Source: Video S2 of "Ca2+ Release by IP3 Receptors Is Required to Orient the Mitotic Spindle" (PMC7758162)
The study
The authors compare dividing human embryonic kidney (HEK) cells that have inositol 1,4,5-trisphosphate receptors (IP3Rs, calcium-release channels of the endoplasmic reticulum) with HEK cells in which all three IP3R subtypes were disrupted by CRISPR/Cas9 (IP3R-KO), and test what IP3Rs do in mitosis.

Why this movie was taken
It follows spindle and chromosomes in live cells. It appears to join three clips: (A) a wild-type (WT) cell, (B) an IP3R-KO cell and (C) another IP3R-KO recording; labels at lower left give the genotype. Four panels: mCherry-α-tubulin (microtubules, top left), histone-2B-EGFP (chromosomes, top right), brightfield (bottom left) and overlay (bottom right; tubulin red, histone green). Widefield images of a single focal plane, 100x objective, 37°C, on fibronectin-coated glass, viewed along the axis perpendicular to the substratum. One image per minute, played at 7 frames/s; clock in hr:min, expected to restart with each clip. Scale bar 20 µm.

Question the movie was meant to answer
How do the spindle and chromosomes behave over time during division in cells with and without IP3Rs?

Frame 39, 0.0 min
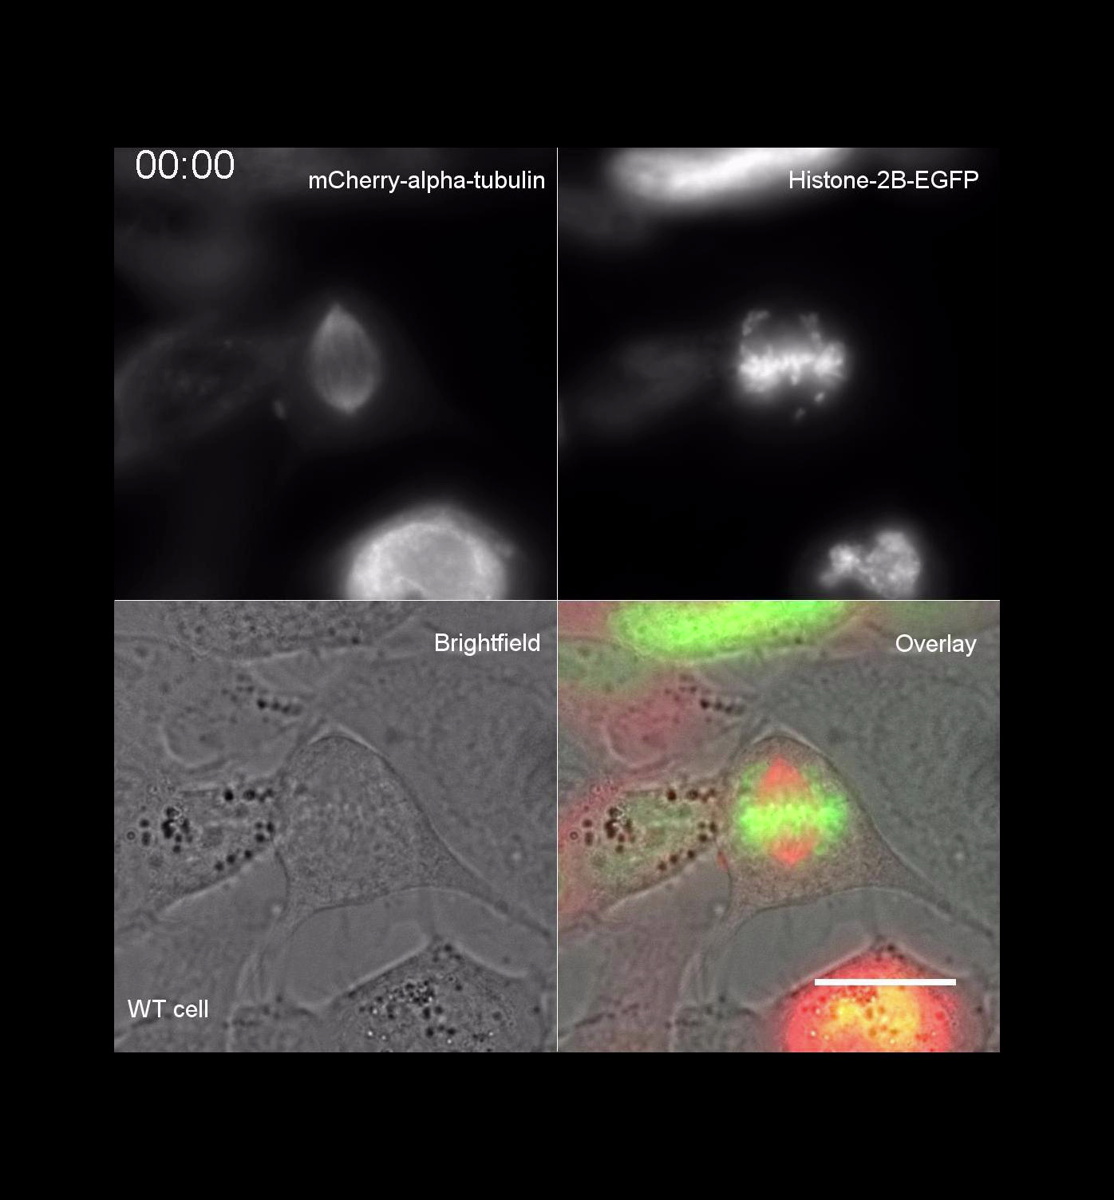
This wild-type HEK cell is in late prometaphase: its two-pole spindle is built, but it is still gathering chromosomes onto the plate. mCherry-α-tubulin shows a compact spindle about 15 µm long with both poles in focus, so its axis lies roughly parallel to the substratum. Most histone-2B-labelled chromosomes form a band across the spindle's middle, while two clusters flank one pole and a few smaller pieces lie toward the other. The cell has not fully rounded up and still has tapered extensions between its neighbours.

In dividing cells generally, kinetochores attach chromosomes to microtubules, and motors and microtubule dynamics bring them to the equator. Unattached kinetochores keep the spindle assembly checkpoint active, delaying anaphase; the stragglers here probably do so. Astral microtubules, too faint to resolve here, link the poles to cortical dynein, which pulls on them to position and orient the spindle.

IP3Rs release Ca²⁺ from the endoplasmic reticulum. Comparing this cell with IP3R-KO cells asks whether division needs them for spindle assembly and position, chromosome alignment, or timely separation. No Ca²⁺ reporter is present, so the movie can show the consequences of losing IP3Rs but not the signals themselves.

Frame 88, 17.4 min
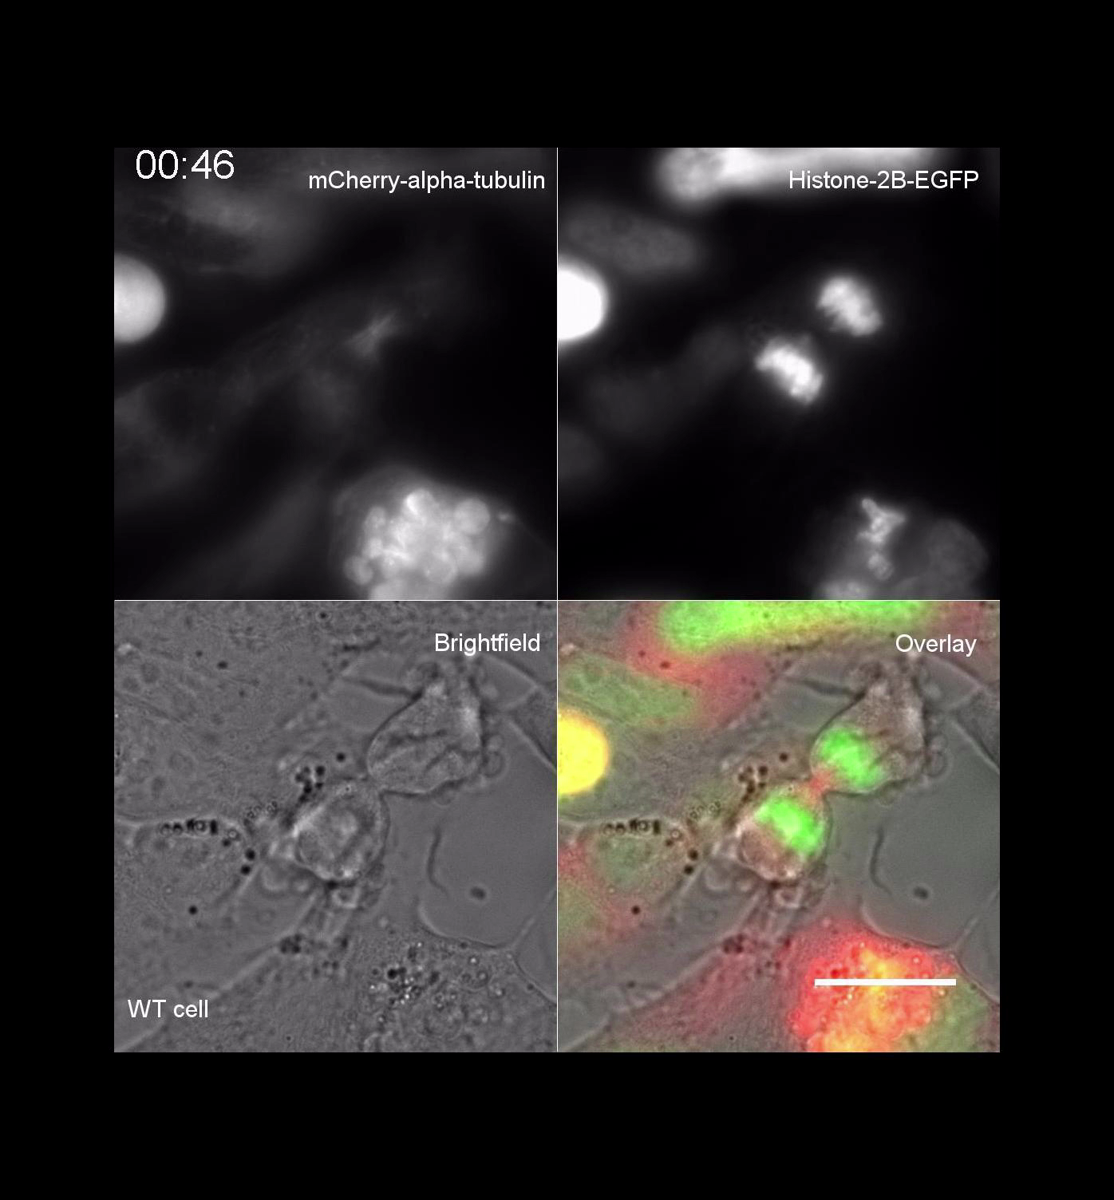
The wild-type cell completes alignment, turns its spindle and divides its chromosomes evenly. By 00:07 on the clock it has rounded up and its stragglers have joined a tight plate, yet anaphase begins only at about 00:34-00:36, perhaps while the last attachments satisfy the checkpoint and cyclin B and securin are degraded. Until 00:33 the plate turns by about 70° but stays edge-on, with both half-spindles about equally distinct, so the spindle rotates within the plane of the substratum. Cortical dynein pulling on astral microtubules is the likely motor. Over 00:34-00:36 the plate broadens into a rounded patch of single chromosomes and one half-spindle becomes clearer than the other. That is partly the chromatids parting, but it also suggests a brief, slight tilt.

The tilt does not last: by 00:38 two chromatid sets stand about 9 µm apart, both in focus. A few arms trail between them at 00:36-00:37 and are gathered in soon after, leaving no laggard. The furrow enters from about 00:40 and by 00:46 has pinched the cell, with the sets about 12 µm apart and tubulin bundled in the bridge, consistent with midzone microtubules compacted by the actomyosin ring. The division axis has swung back about 35° as the daughters reshape. Both daughters lie beside each other near the substratum.

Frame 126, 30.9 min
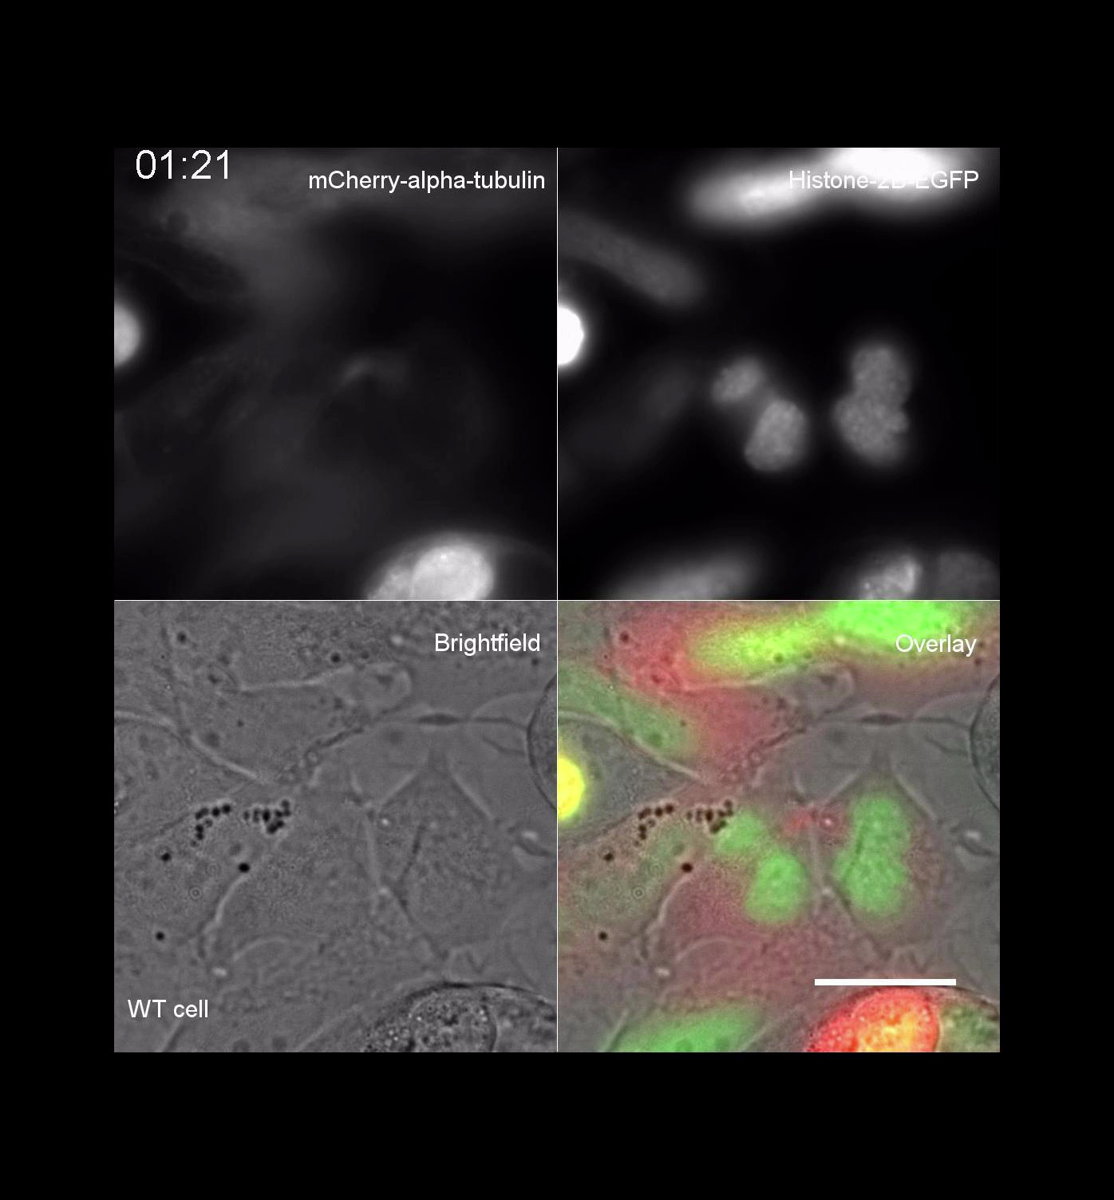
The wild-type daughters leave mitosis: they rebuild interphase nuclei and spread side by side on the fibronectin. From 00:46 to 01:21 each compact chromatid set swells from roughly 55-60 to about 140 µm² in projection, smooths and dims as histone-2B spreads through a larger volume. This fits falling Cdk1 activity, chromatin decondensation and nuclear-envelope reassembly, although no envelope marker is present. The blebbing daughters become smooth spheres by 00:58, then flatten until their outlines are faint, one a few minutes ahead of its sister, probably as adhesions are rebuilt and cortical tension relaxes. Their shared axis also turns by about 35° within the substratum plane.

Tubulin stays bundled where the daughters meet. It is fainter by 01:21, but abscission itself is not visible.

Both nuclei become lobed, and one narrows into two parts that look almost separate. These parts arise from a single chromatin mass after 01:12, so a lagging chromosome is unlikely. Lobes joined outside the focal plane are more likely than a true split. Both daughters stay attached, the wild-type reference for the IP3R-KO clips.

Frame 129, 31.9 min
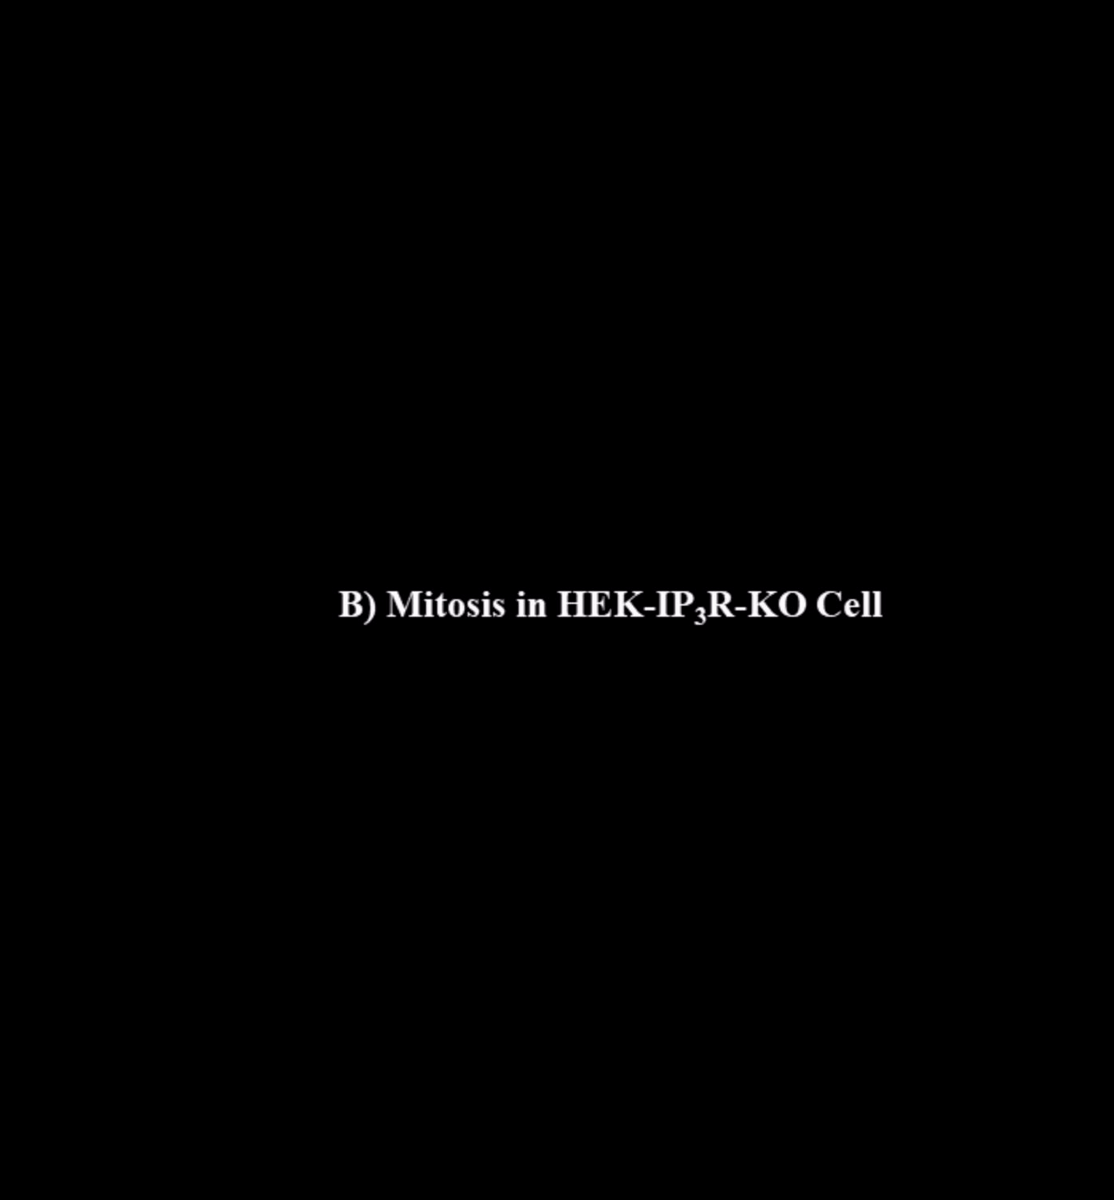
No cell is shown here: the wild-type recording ends at 01:21 with both daughters spread side by side and abscission unseen, and a title introduces an IP3R-KO cell. The next images therefore show a different cell, not a later stage of this one.

With all three subtypes disrupted, that cell cannot release Ca²⁺ from its endoplasmic reticulum through IP3Rs, although other Ca²⁺ routes, such as entry across the plasma membrane, may remain. Different roles for IP3Rs predict different defects. A role in spindle assembly or chromosome capture predicts abnormal poles, persistent stragglers or delayed anaphase. A role in positioning, perhaps through astral microtubules and cortical dynein, could leave a normal spindle that is off-centre or tilted, with one pole or chromatid set leaving focus. The wild-type spindle turned within the substratum plane through metaphase and at most tilted slightly for a couple of minutes as anaphase began, so neither rotation nor a brief tilt alone would be a defect; a lasting tilt would be. One cell per genotype can illustrate a difference, not establish its frequency.

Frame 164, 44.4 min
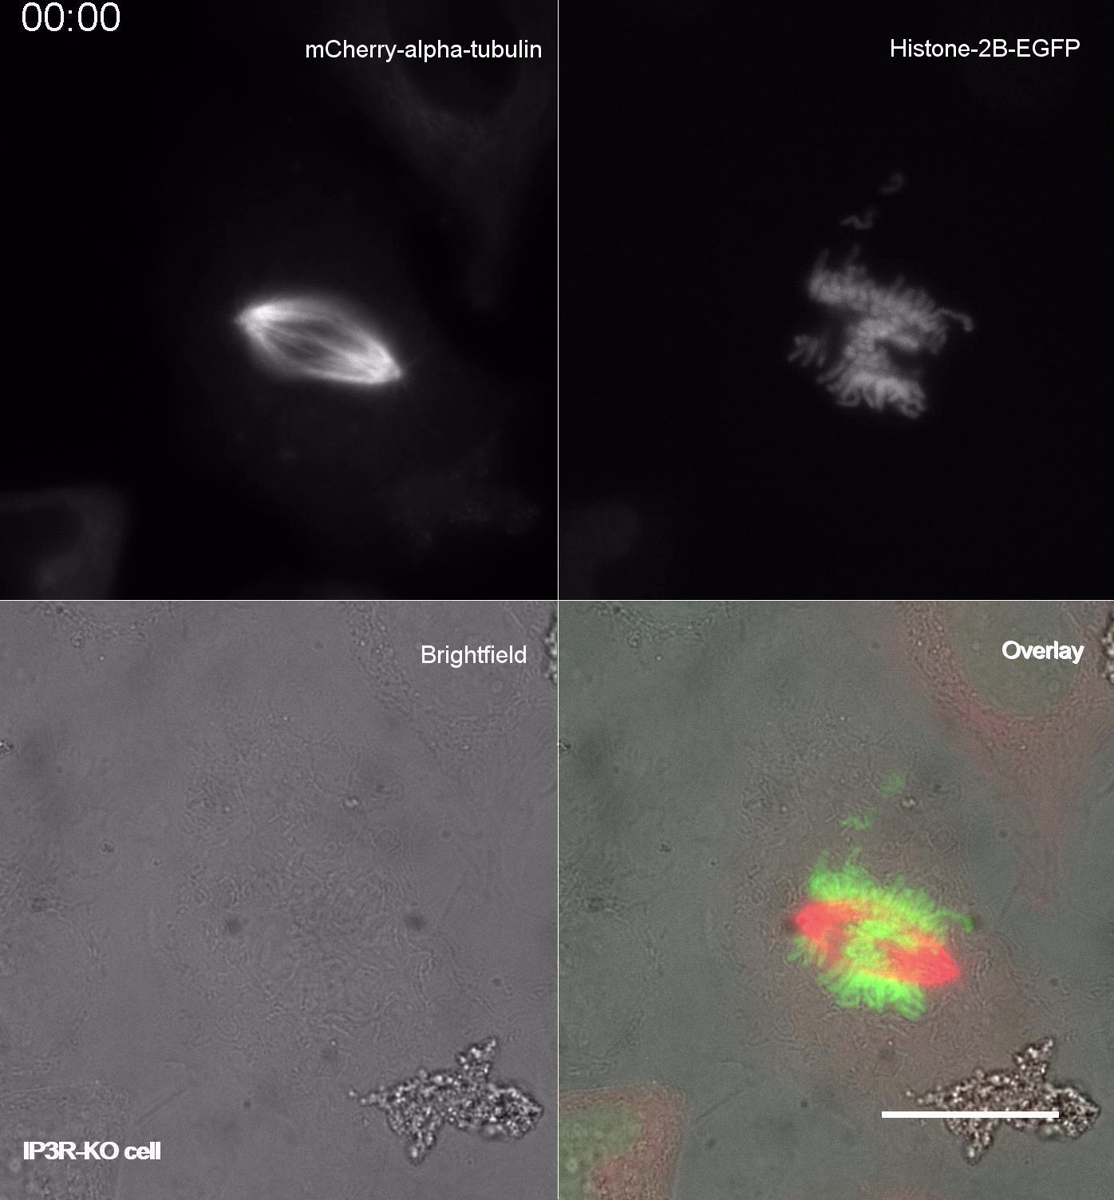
The IP3R-KO cell has built a bipolar spindle without IP3Rs and is in prometaphase, still gathering its chromosomes. mCherry-α-tubulin shows two focused poles about 19 µm apart, both in focus, so the spindle lies roughly parallel to the substratum. Losing IP3Rs has therefore not prevented bipolar assembly in this cell.

Histone-2B-labelled chromosomes cross the spindle's middle but also line its flanks with their arms pointing outward, probably pushed out by microtubules and chromokinesins. Two chromosomes lie about 14 and 19 µm from the spindle centre, well off to one side. They probably still need capture by astral microtubules, and their unattached kinetochores would keep the checkpoint active. Stragglers also occurred in the wild-type cell, so these alone are not a knockout defect.

The cell is still very flat, with barely visible edges, so it has yet to round up. That flatness may itself hold the spindle level, and whether the spindle is centred cannot yet be judged.

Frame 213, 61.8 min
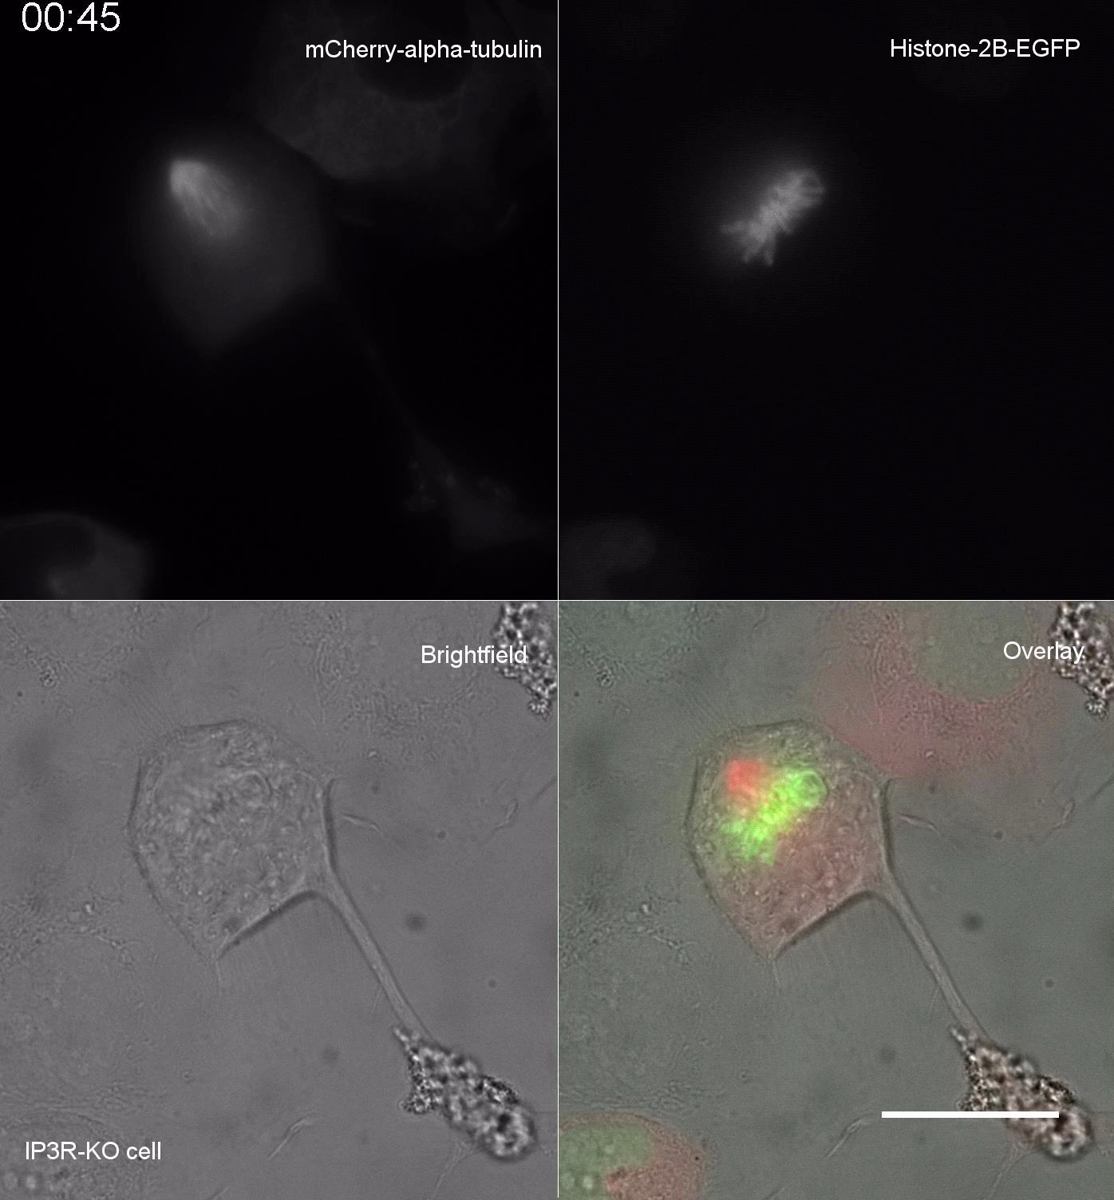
The IP3R-KO cell aligns its chromosomes and then lets its spindle tip out of the substratum plane. Both distant chromosomes join a tight plate by 00:23, so chromosome capture works without IP3Rs in this cell. The spindle turns by about 115° within the plane over those 23 minutes, probably pulled by cortical dynein. It also compacts from 19 to about 12 µm by 00:33 while both ends are still in focus, so this shortening belongs to a level spindle and is not a sign of tilt.

The poles then lose their shared focus within two or three minutes. From about 00:35 only one half-spindle is distinct, its pole 3-4 µm from the cell edge, while tubulin beyond the plate is only a diffuse haze, and this lasts to 00:45. Tilt explains it better than bleaching or focus drift, which should affect both poles. The plate's slightly broader, ragged look at 00:45 also fits an oblique view.

Meanwhile the cell rounds up, leaving a long retraction tail, which probably gives the spindle height to tilt. Anaphase has not begun, but about 22 minutes after alignment this is no clear delay relative to wild type.

